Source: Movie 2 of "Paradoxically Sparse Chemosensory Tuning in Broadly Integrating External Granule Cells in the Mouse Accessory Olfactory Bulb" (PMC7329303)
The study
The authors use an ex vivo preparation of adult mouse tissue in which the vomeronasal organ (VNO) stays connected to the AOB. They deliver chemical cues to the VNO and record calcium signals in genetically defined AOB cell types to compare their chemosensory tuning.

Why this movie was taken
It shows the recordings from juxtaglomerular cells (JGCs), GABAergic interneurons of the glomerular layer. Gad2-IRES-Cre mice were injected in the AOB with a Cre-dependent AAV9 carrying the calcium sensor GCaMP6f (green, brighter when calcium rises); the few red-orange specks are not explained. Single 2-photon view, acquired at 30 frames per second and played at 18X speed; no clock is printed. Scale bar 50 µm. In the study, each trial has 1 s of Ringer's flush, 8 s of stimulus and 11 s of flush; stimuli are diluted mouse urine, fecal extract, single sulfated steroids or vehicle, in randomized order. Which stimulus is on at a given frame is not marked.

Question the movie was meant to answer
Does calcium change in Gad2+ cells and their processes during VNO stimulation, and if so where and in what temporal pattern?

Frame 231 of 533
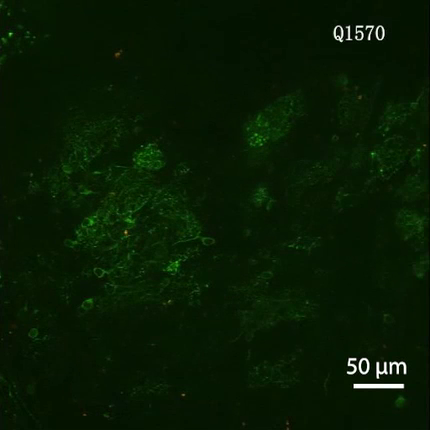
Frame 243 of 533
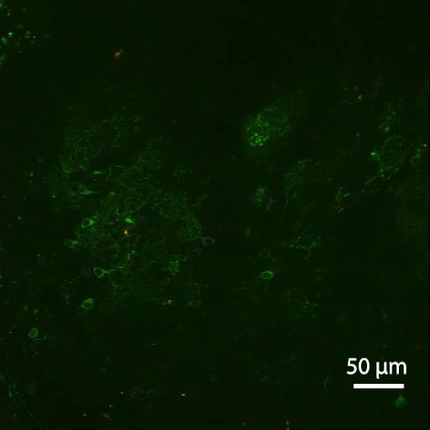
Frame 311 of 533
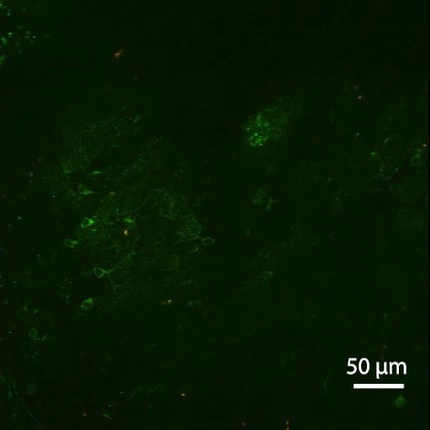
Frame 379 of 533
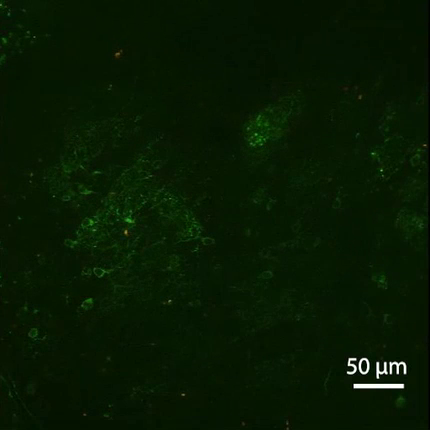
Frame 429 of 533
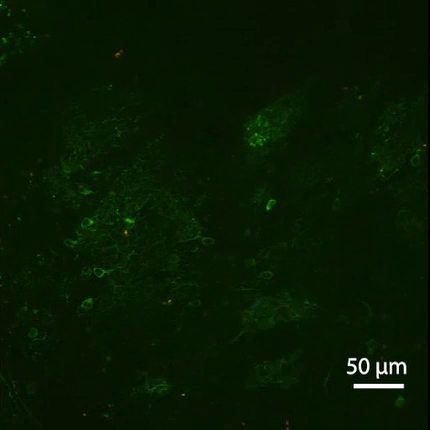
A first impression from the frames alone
The strongest glucocorticoid-sulfate tuft stays almost dark during the field-wide fecal response. Seen: this tuft lights sharply at Q1570 (frames 228-231), Q3910 (334) and Mix (500). In frames 431-449, while the outer lobe, arc and most distant tufts are at their brightest, its site shows only faint haze. It is weakly visible again at A7010 (469-470), so sensor and focus were not entirely lost. It also shows little at FUrine (167). Known: glucocorticoid sulfates and fecal bile acids are distinct classes of vomeronasal cue. Inference: either its sensory input ignores fecal ligands, or lateral inhibition from the strongly driven neighbours holds it down. Flow, solvent or global excitation should not skip one tuft between two bright ones, so this supports glomerulus-specific tuning better than the breadth of the FFeces response does.

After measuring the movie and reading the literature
A steroid-responsive tuft stays nearly silent to feces
In one recording of the mouse accessory olfactory bulb, one round tuft of inhibitory-cell processes that lights strongly to two stress-hormone sulfates gave less than about a quarter of that response when fecal extract drove almost everything around it; the cause is untested, and feces was given only once.

Untested first: feces was given once, sensory terminals were not imaged and inhibition was not blocked. The near-silence is measured; its cause is inferred.

In the accessory olfactory bulb, inhibitory juxtaglomerular cells share small tufts with incoming sensory axons. Fecal extract lights nearly this whole field. Does one round tuft really sit it out?

Nearly. The tuft brightens by about 40 grey levels to corticosterone sulfate (Q1570), hydrocortisone sulfate (Q3910) and the mixture. Its average also rises by 18 during feces, which would seem to refute the reader. But the rise is largest beside the blazing arc, and dark tissue outside rises too. Tested by its own fine texture away from that border, no feces response exceeds chance, while the half-size vehicle-trial activity is obvious. Adding known fractions of the tuft's own pattern shows that a response above about a quarter would have been found. Arc and lobe meanwhile rise more than 2.5-fold, and focus looks steady.

This is the exception. Of 46 glucocorticoid-responsive peaks, 39 rise at least as much to feces; only 4 rise less than half as much, and 2 of those are this tuft. Nor is it a clean glucocorticoid detector: it fires in 12 of 14 non-fecal trials, including vehicle, and unstimulated. One quiet trial is therefore modest evidence.

The simplest reading, at about 65%, is that its sensory input is poorly tuned to fecal cues. Chance or a hidden weak response comes next. Lateral inhibition is less likely, since the tuft responds at A7010 and Mix while the arc is also raised, though never as high as in feces.

The tuning is known. In the nearest paper, 10 of 87 mitral cells answered sulfated glucocorticoids but not feces, against 5 answering both. The source paper's Figure 3C has a few such juxtaglomerular cells, although nearly all Q1570 cells there answer feces. Movie 1 has two feces-silent Q3910 spots, but urine drives both; Movie 3 cannot test it. What is added is one spatial example in inhibitory neuropil.

A less expected detail is that Q1570 and Q3910 light different patterns inside the tuft (correlation 0.49). Two similar components emerge from frames that exclude both stimuli, and of 11 other events 5 favour one, 3 the other and 3 are mixed. The tuft may hold two partly independent sets of processes. Separate cells, stacked glomeruli and mixed input remain open; repeats, a focal stack and terminal imaging would decide.

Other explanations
1. Chance, adaptation or state in a single trial, or a weak response hidden by arc light and video compression, about 18%. For: the tuft is erratic, and the Q3910-like component reaches 0.21. Against: a full-size response would have been detected.

2. Lateral inhibition from strongly driven neighbours, about 14%. For: neighbours are at their brightest. Against: the tuft responds at A7010 and Mix while the arc is again raised (49>60, 38>49), and no dip below baseline is seen. Weak evidence: those arc levels are below the FFeces peak of 86, and a dip is hard to see from a low baseline. Not testable without drugs.

3. Focus shift or sensor loss, about 3%. Against: shift 0.1 px or less, stable texture, responses resume at A7010. Axial shift was tested only through texture.

4. Flow or solvent: does not explain one tuft failing. It may contribute to the MeOH event; the Q1570 stock is made in water.

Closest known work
Nearest, PMC4919516 (opened): 10 of 87 mitral cells respond to sulfated glucocorticoids but not feces, 5 of 87 to both; Fig 2b is a Q1570+Q3910 cell silent to feces; no appreciable sulfated glucocorticoids found in the fecal polar fraction. Same tuning. Different: mitral cells by electrophysiology. Left as new: one spatial example in Gad2+ neuropil beside feces-driven tufts, and its two-part structure.
PMC7329303 (opened): source paper, a few JGCs with this tuning in Fig 3C.
PMC6397951 (opened in passages): main-bulb JG cells of one glomerulus share odor selectivity and baseline fluctuations; the two-part tuft would differ from this.
PMC3578271 (opened in passages): main-bulb JG cells cluster around the glomerulus with the same specificity, but change response type between odorants.
PMC6265328, PMC8270923 (abstracts only): microdomains within main-bulb or Xenopus glomeruli.

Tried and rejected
Plain region average: misleading, giving FFeces +18 to +21 from light near the arc. My first estimate of a hidden response (10-20%) was too tight; the measured limits are 22% and 25%. Focus drift as cause of silence or of the two patterns. FUrine silence as tuning: not safe, because the field barely responds to urine here (99.9th percentile 18, MeOH 24). MeOH event as vehicle response: undecidable from one trial; half-rise frame 62, label at 53, and similar unstimulated events occur. A recalled AOB glomerular-map paper was not found (a check opened an unrelated paper) and is not used.

